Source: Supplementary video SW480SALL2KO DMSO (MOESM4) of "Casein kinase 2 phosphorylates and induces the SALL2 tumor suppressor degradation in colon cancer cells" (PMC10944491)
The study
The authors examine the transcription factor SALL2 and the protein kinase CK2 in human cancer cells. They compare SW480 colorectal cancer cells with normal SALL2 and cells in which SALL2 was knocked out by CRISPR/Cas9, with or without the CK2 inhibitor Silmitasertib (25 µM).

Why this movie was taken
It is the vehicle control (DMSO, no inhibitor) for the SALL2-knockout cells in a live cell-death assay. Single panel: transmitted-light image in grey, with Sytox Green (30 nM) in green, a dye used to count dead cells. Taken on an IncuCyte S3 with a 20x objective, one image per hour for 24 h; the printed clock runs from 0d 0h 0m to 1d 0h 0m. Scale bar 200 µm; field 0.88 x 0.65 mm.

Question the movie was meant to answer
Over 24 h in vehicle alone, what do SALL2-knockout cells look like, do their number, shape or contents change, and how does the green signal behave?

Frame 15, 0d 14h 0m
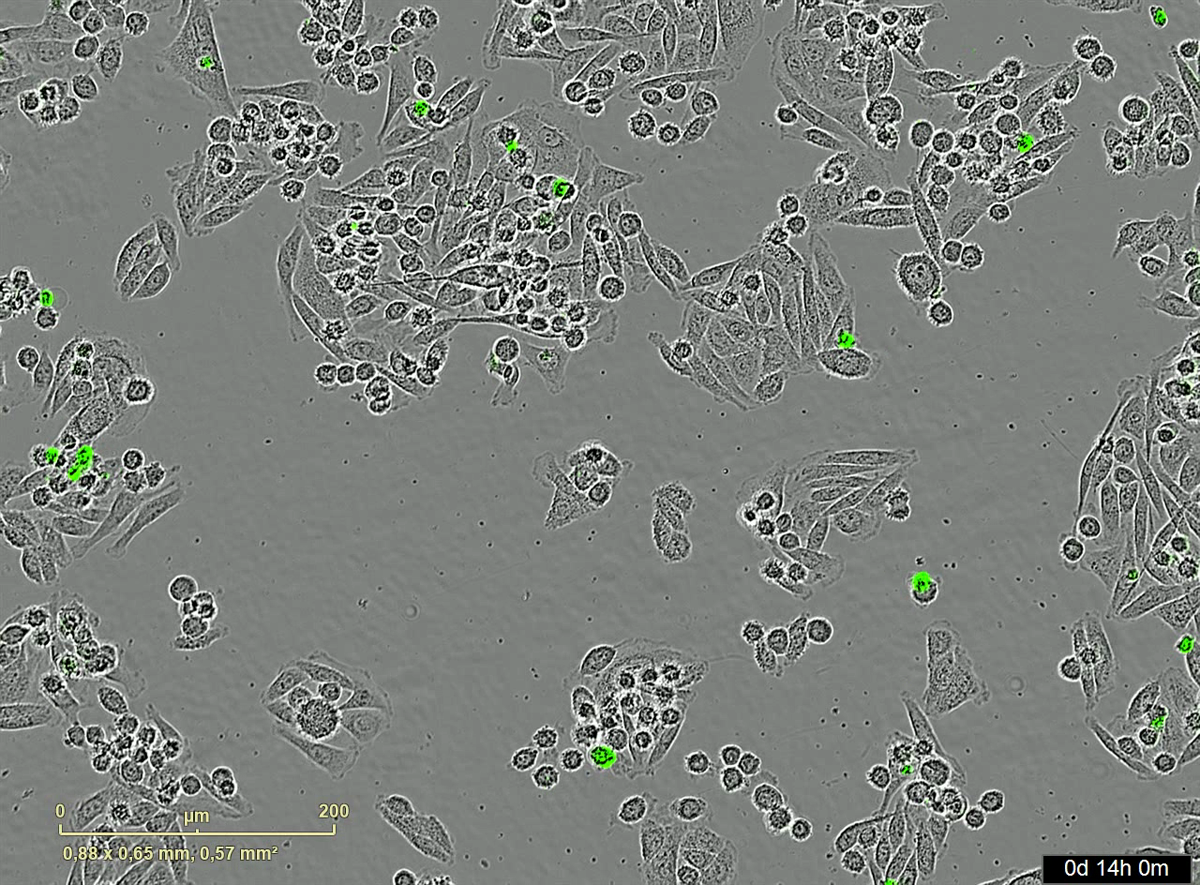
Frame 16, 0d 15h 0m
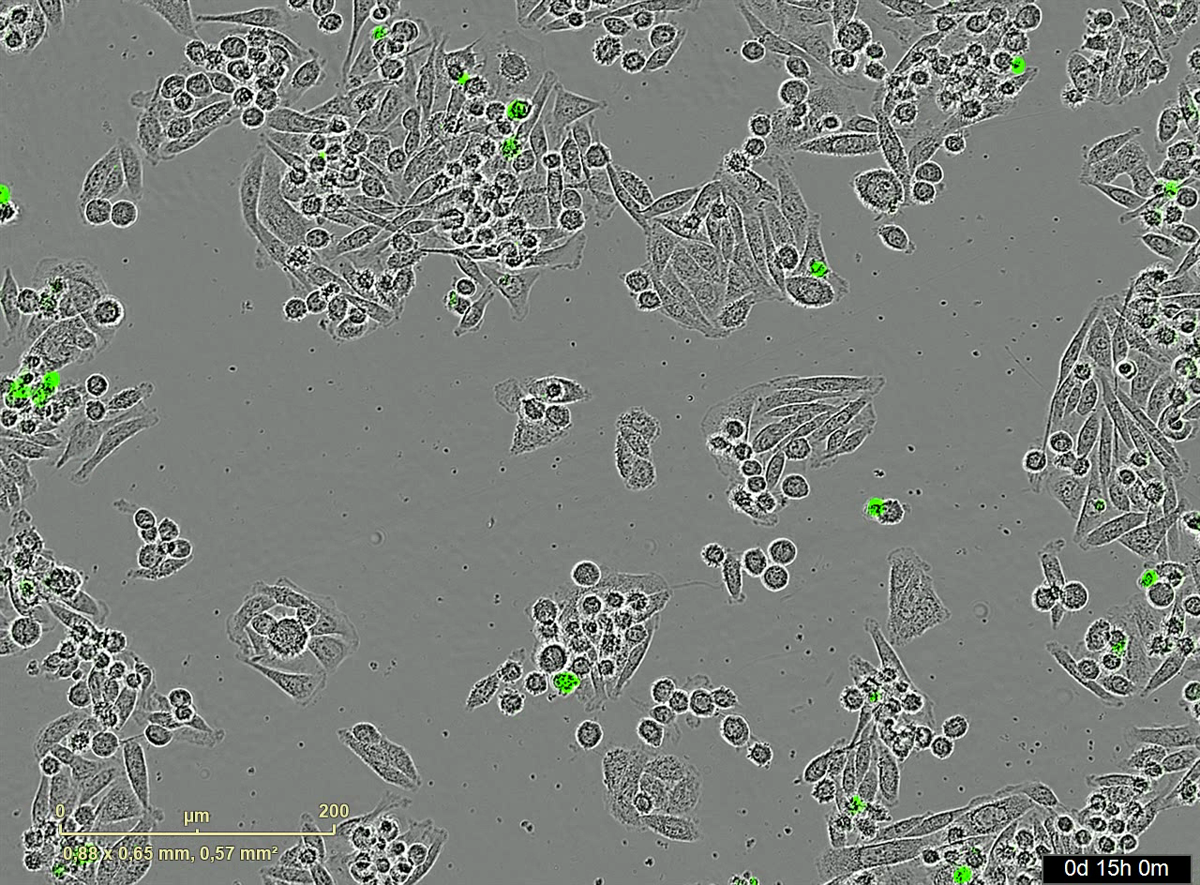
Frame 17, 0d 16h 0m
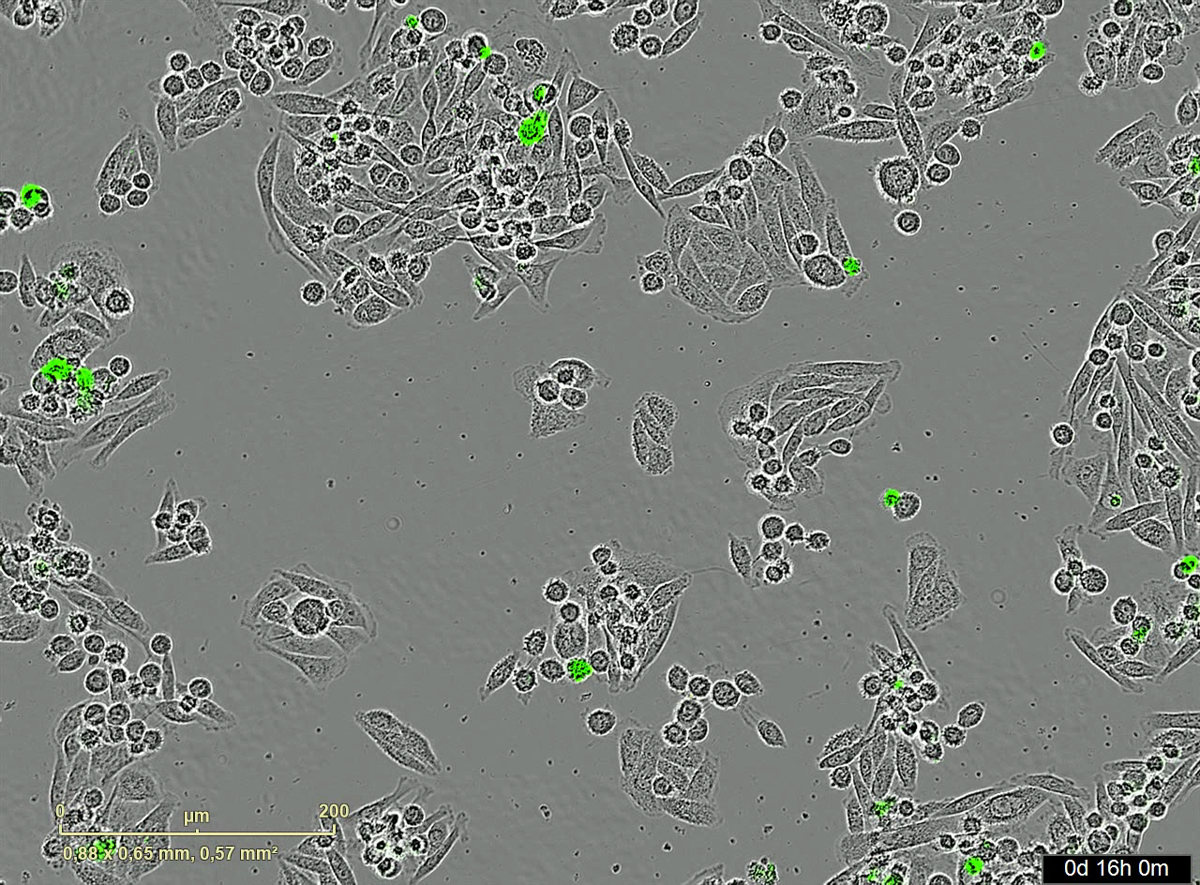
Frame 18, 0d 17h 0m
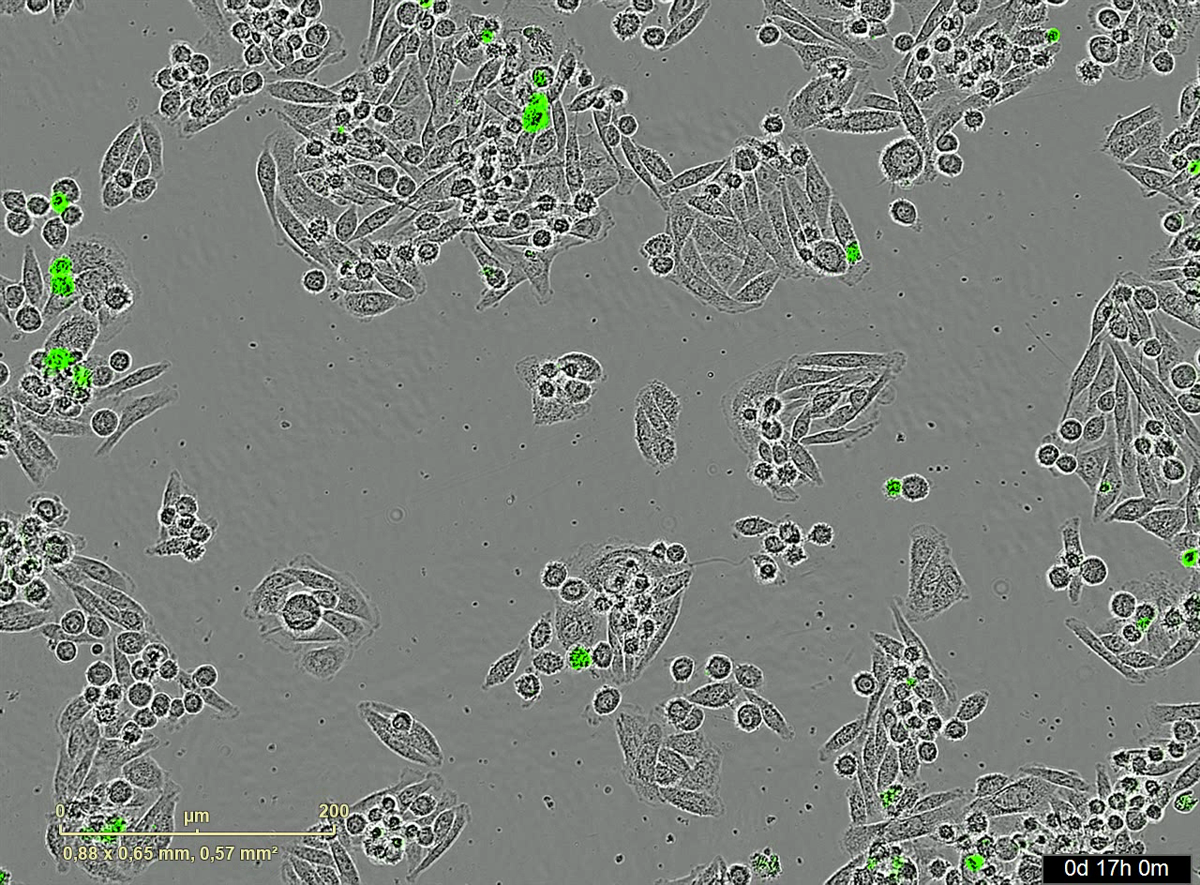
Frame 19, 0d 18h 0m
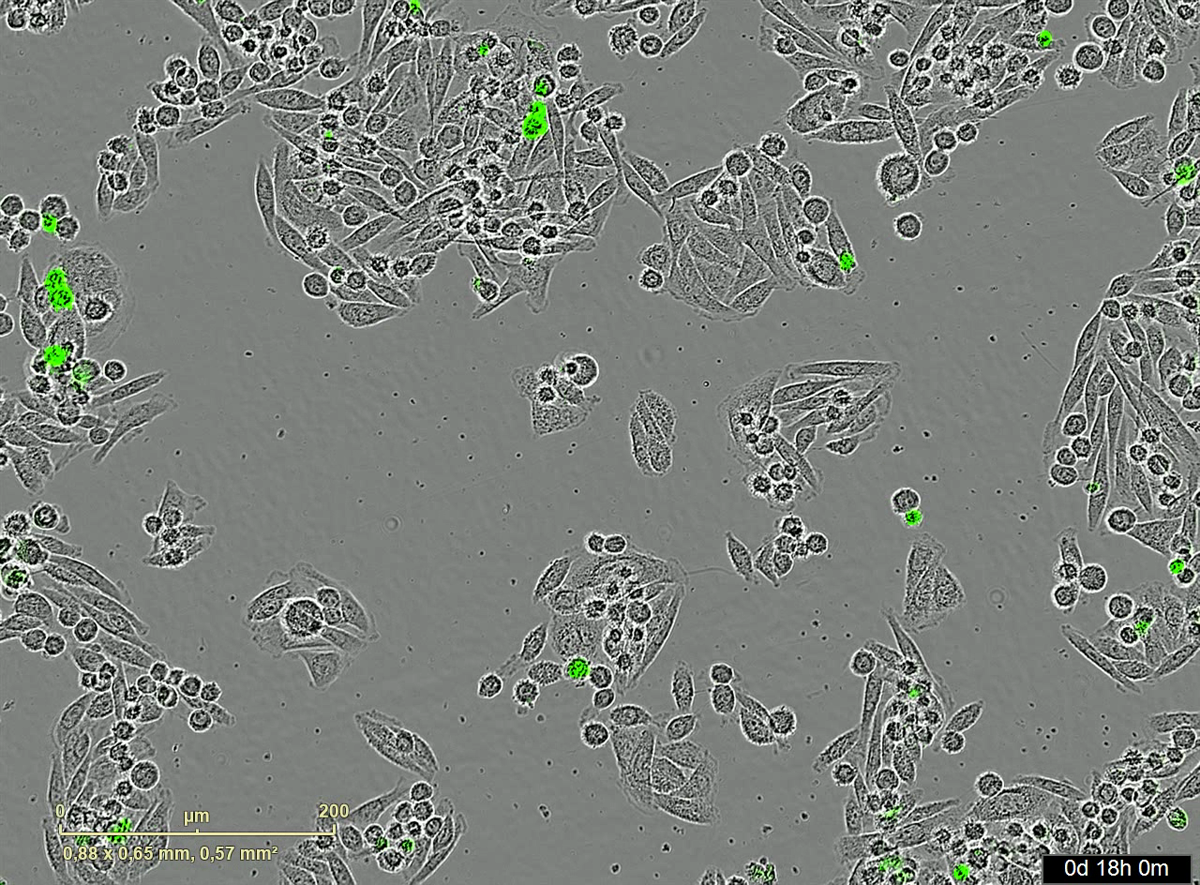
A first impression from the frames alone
A large round cell is held for many hours in a cradle of crescent-shaped neighbours, then is replaced by smaller cells. Seen: this island contains a large flat cell early on. From about 14-16 h a large dark round body lies at its centre, with thin spread cells curved around it. It persists to 21 h without strong Sytox. At 22-23 h smaller round cells lie there and the curved arrangement opens. Known: unperturbed mitotic rounding usually lasts about an hour, and most clear cases here agree. Inference: this could be a prolonged mitosis of a polyploid cell, a cell-in-cell structure, or a long-lived round cell hemmed in by neighbours. The notes describe the upper-right giants but not this one.

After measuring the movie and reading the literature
Giant cancer cell stays round eight hours
In one control movie of colon cancer cells lacking the gene SALL2, one giant cell stays balled up for eight hourly frames, pinches into lobes and ends as one large flattening cell again, probably a slow and incomplete division, although no DNA label was present to prove it.

The tests that would prove a long mitosis, namely DNA and spindle labels, z-stacks and faster sampling, cannot be run on this movie. What follows is what the pixels show for one cell.

A very large, flat cell with a big nucleus lies in the lower-left island from the start. Between 13 and 14 h it rounds up and its nuclear outline fades. It stays a dark ball 26-28 µm across in 8 of 8 frames from 14 to 21 h, wrapped by thin neighbours and without Sytox. A separate tracker found the same interval. A stage jump between frames 15 and 16 does not change its identity.

The reported ending needs correcting. At 22 h the ball is lobed, at 23 h the lobes are joined, and at 24 h one large cell of about 29 µm is flattening. Small cells lie near it, but some come from dividing neighbours.

Of 7 montaged smaller cells, 5 round for about one or two frames and divide. That sample leans towards short events, and 47 of 296 small-cell tracks last 3 h or more with crowded non-dividing cells mixed in. Among large round cells in this movie, 6 of 11 tracks, the island included, last 3 frames or more. Of the other five, 2 are followed by several smaller cells, 1 shows furrow-like lines at the end, 1 re-flattens and 1 leaves the field; two of the automated durations overstate sharp rounding. Some have no cradle, so the cradle looks incidental.

The best reading is a prolonged, probably multipolar mitosis with incomplete cytokinesis, about 65%. Rounding, lobing and re-spreading are seen; mitosis, ploidy and cause are not. A wild-type cell in drug also made three lobes and became one body, so SALL2 loss is not required for that ending. Against the reading, a knockout cell in drug stays round 9 h without dividing, and published multipolar metaphases last up to 220 min.

Wild-type DMSO gave 4 usable large roundings, all one frame, only 1 of matching size. A SALL2 effect is therefore untested, and Sall2-null fibroblasts leave mitotic arrest faster, not slower.

The paper scores death and vacuoles only. Multipolar mitosis in SW480, hours-long endomitosis of giants and fusion of multipolar daughters are known. What is new is an unreported, unlabelled example.

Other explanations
1. Interphase giant that rounds up under crowding, then is pulled out of shape and respreads: about 18%. For: tight cradle, internal lines at 17-19 h, one large cell at the end, the non-dividing round cell in KO drug. Against: abrupt rounding, lost nuclear outline, lobing; some long-rounding giants have no cradle.
2. Cell-in-cell: about 7%. For: bright rim, hugging neighbours. Against: the same cell is flat in full view before 14 h. No z-stack.
3. Dying or damaged cell: about 5%. Against: Sytox-negative to 24 h and re-flattens; sub-lethal damage not excluded.
4. Several brief roundings: about 5%. Against: round in 8 of 8 consecutive frames at stable size; sub-hour spreading is unseen.
SALL2 loss as cause is a separate question and is untested: one clone, one field, one size-matched WT cell.

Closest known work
Nearest, PMC2289843 (opened): SW480 has 4% multipolar mitoses; multipolar metaphase is prolonged in HEK293 (mean 91, range 16-220 min, versus 34 min) and exit is delayed in WiT49 and HEK293. Same: cell line, slow abnormal mitosis. Differs: SW480 timing not measured, shorter times, no re-merging giant. Left as new: an unlabelled 8 h example in a SALL2-knockout SW480 clone.
PMC9957731 (opened): endomitosis of polyploid giant ovarian cells lengthens to 7 h. Differs: ovarian, labelled.
PMC3071733 (opened): multipolar cells stay in metaphase, make three daughters, or daughters fuse in telophase/cytokinesis. Differs: asbestos-treated lung cells.
PMC7877541 (opened): two small tetraploid DLD-1 clones take 59.8 and 47.2 min versus 41.1 min, so tetraploidy alone gives a small delay.
PMC6026872 (opened): Sall2-null fibroblasts leave nocodazole arrest faster, the opposite direction.
PMC6721694 (abstract only): heat-induced polyploid cells divide multipolarly.

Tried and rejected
Repeated or spliced frames: only the last frame is duplicated. Hidden Sytox signal: none. Plain replacement by small cells: rejected. Track lengths of r 11-14 px objects as mitosis times: not usable, since 47 of 296 KO and 17 of 176 WT tracks last 3 h or more with mitotic and piled-up cells mixed and detections flickering. Counting every r >= 15 px hit as mitosis: rejected after viewing; 2 of 6 WT hits are a doublet or dead mass and the 3 viewed KO-drug tracks are not clearly mitotic. Taking automated durations at face value: rejected for the 13-22 h and 7-15 h tracks. Not run: size-matched genotype test with enough cells, viewing of the 5 short KO large tracks and of the remaining short drug-movie hits.

